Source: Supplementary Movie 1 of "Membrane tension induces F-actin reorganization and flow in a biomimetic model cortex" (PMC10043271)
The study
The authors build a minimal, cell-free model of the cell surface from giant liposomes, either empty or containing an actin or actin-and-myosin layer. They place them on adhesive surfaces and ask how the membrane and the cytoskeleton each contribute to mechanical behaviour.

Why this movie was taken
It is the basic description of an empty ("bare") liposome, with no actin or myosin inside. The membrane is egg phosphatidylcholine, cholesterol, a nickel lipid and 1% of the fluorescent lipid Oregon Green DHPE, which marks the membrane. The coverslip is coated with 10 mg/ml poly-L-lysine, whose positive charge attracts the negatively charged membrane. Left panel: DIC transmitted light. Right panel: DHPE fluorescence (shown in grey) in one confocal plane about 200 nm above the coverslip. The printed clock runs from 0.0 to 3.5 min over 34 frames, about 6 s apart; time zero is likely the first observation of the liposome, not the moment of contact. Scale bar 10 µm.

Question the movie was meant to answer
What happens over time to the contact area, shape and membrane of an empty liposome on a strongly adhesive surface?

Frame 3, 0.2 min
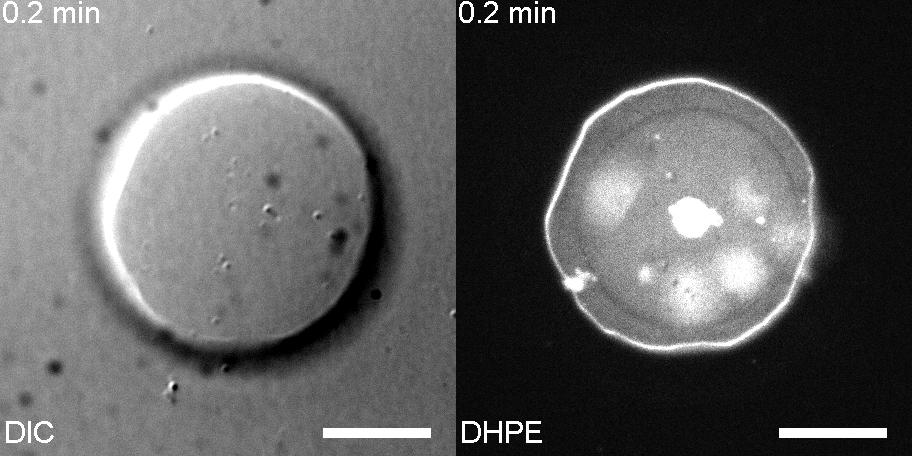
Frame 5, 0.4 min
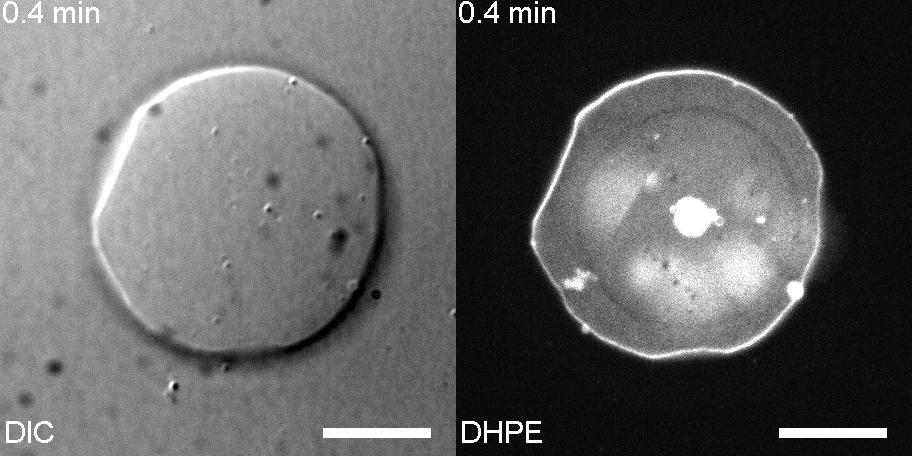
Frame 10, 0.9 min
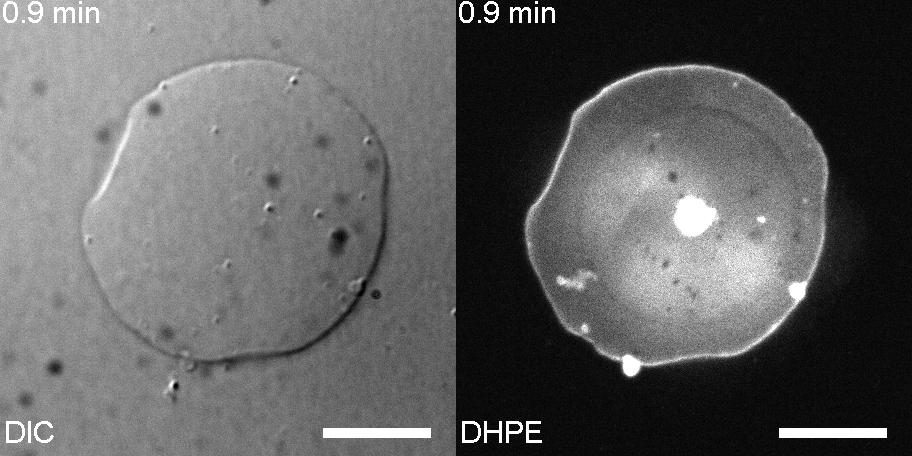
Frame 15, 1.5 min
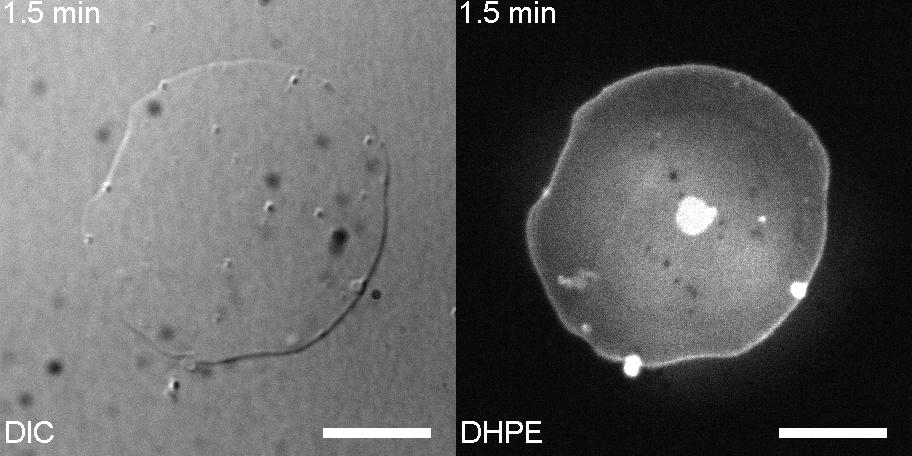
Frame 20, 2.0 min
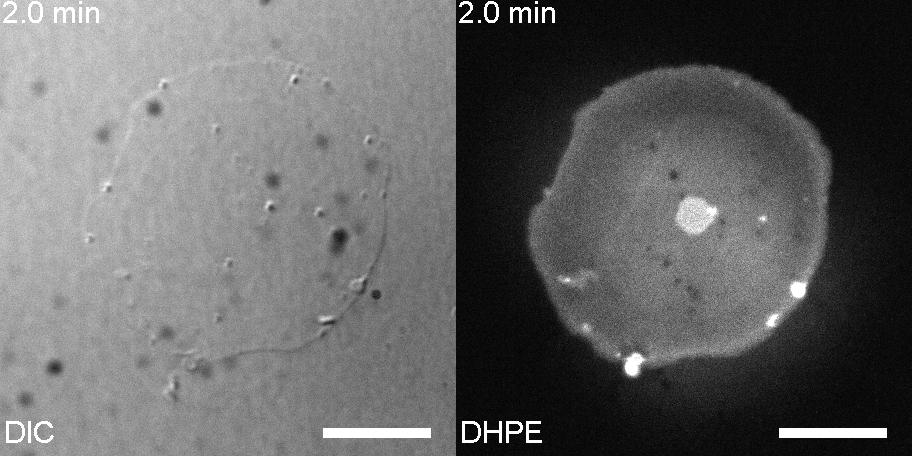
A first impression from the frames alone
A spreading DHPE patch meets a straight boundary that later appears in the bound bilayer. Seen: the left patch is rounded at 0.0 min. From 0.1-0.2 min it has a sharp, straight side facing the central mass, and it keeps that side to about 0.8 min while broadening elsewhere. From about 1.3 min a faint line or intensity step runs in nearly the same place and direction, within roughly 1 µm, and it persists after the roof is gone. A blurred vesicle above focus should not have a razor-straight side. Inference: at least this patch may be lipid spreading in or very near the bound membrane and blocked by a linear feature such as a scratch, a coating edge or a membrane fold. This weakens my earlier reading of all the blurred patches as out-of-focus vesicles. A vesicle with a flat facet and an unrelated scratch remain possible.

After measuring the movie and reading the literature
Glowing lipid patch stays cut along a line
In one empty liposome spreading on sticky glass, one glowing lipid patch had a straight side for almost a minute, and a faint straight streak later lay in the same place in the membrane left on the glass; what the line is, and whether it blocks lipid movement, is untested.

No test available here can show what the line is made of or whether it blocks lipid: there is no z-stack, bleaching or coating label, and the diffusion test I could run did not favour a barrier. The finding rests on one patch, one line and one liposome.

What is seen is solid. As this empty liposome settles on polylysine-coated glass, several bright patches lie in its contact area. The left one gains a straight side by frame 2. Fitted separately, that side runs at 119.7-121.7° and the later line at 120.1°; they are 0.1-0.25 µm apart. Drift is at most 0.1 px. At its clean part the side has sigma 0.13-0.21 µm, steeper than any edge on two other patches scanned. An object blurred by lying above focus would not give this. The line stays put while the roof pore sweeps over it and gains contrast afterwards, so it is in or under the bottom membrane.

The step over the line grows from 10% to 38% by frame 6 and is gone by about frame 12, while patch area rises from 12.6 to 21.5 µm². So the patch widens elsewhere while its straight side holds for roughly 50 s.

Several results limit the reader's idea of blocked spreading. The step occupies only about a third of the line; just above it, light lies on both sides from frame 6, around a bright spot that appeared almost on the line at frame 4. Simulations fit almost equally with and without a wall, and mostly prefer no diffusion. A neighbouring patch gains about eightfold in fitted integral at similar brightness, so patches are not fixed pools of dye. The upper part of the line is undetected before frame 4, which leaves a membrane fold possible, and DIC shows no line.

My reading is a linear feature of the glass or coating, with a patch edge pinned on it. An attached vesicle or extra bilayer stopped at the line is at least as likely as lipid held by a barrier. Blisters, found in 73% of such liposomes, are less likely because no matching disc appears in DIC.

The paper prints this liposome in Fig. 1c and Supp. Figs 9 and 13; no passage I read discusses the patch or line. Linear surface steps hindering lipid movement are known (PMC5449048). What remains new is one accidental example.

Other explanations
(1) Internal vesicle or second bilayer on the floor whose contact edge is pinned at the line, no lipid mixing. For: patches start as small spots and widen at near-constant amplitude; the step is confined to the patch's own side. Against: its other edges are soft. About 40%. 
(2) Lipid held by a barrier in the bound bilayer. For: sharp step that later equalises. Against: points b-d above. About 25%. 
(3) Blister (membrane lifted off the glass) pinned at the line. For: 73% of bare liposomes at 10 mg/ml have blisters that grow then vanish before rupture, and their mean radius is 1-2 µm. Against: published blisters are round and visible in DIC; no matching DIC disc here; a lifted membrane should dim in this plane unless its dye is brighter off polylysine. About 12%. 
(4) Out-of-focus vesicle over an unrelated scratch: contradicted by the sharp edge and co-location. About 5%. Remainder: unknown. 
Separate question, what the line is: membrane fold or tubule instead of a substrate feature, about 25%. It would be DIC-faint and could appear late; near rim-to-rim straightness and immobility speak against it. 
(5) Drift artefact: rejected.

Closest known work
Nearest, opened: PMC5449048, a review in which linear atomic steps on TiO2 distort a supported bilayer and act as barriers to lipid diffusion, and fabricated structures control it. Same: linear substrate feature affecting a bound bilayer. Differs: crystal steps, single-molecule tracking, ~200 nm compartments, no giant liposome. 
PMC9986866 (opened): fluorescent lipid accumulates at built corral edges under an electric field, citing Boxer. Same: fluorescence step at a barrier. Differs: deliberate walls, driven migration. 
PMC9097520 (opened): giant vesicles fusing on glass leave patches, defects and bright excess bilayers; no straight barrier in the passages read. 
PMC8538285 (opened): gel barriers, not relevant. 
Scratch-made corrals are recalled from memory, not read. 
Left as new: only the accidental co-location under one spreading giant liposome.

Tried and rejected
Diffusion with and without a wall: a check (from frame 3) gave slightly lower residuals with a wall (9.8-11.3 vs 10.9-12.8) but a wrong scale and few features; a check with the right scale and stepwise prediction does not discriminate. Neither is used as support. 
Gaussian spreading for a diffusion constant: integrals not conserved, left-patch width does not grow, so no constant is claimed. 
Erf fits of free edges: unstable, some frames giving narrow values (0.12-0.24 µm) that would contradict 'soft' edges; replaced by the chord-gradient scan, where the line side is 1.2-1.4 times the steepest other-patch edge in frames 2-8. 
Registration on the central mass: jumps, replaced by DIC debris. 
DIC line search: none. Other movies: unsuitable.

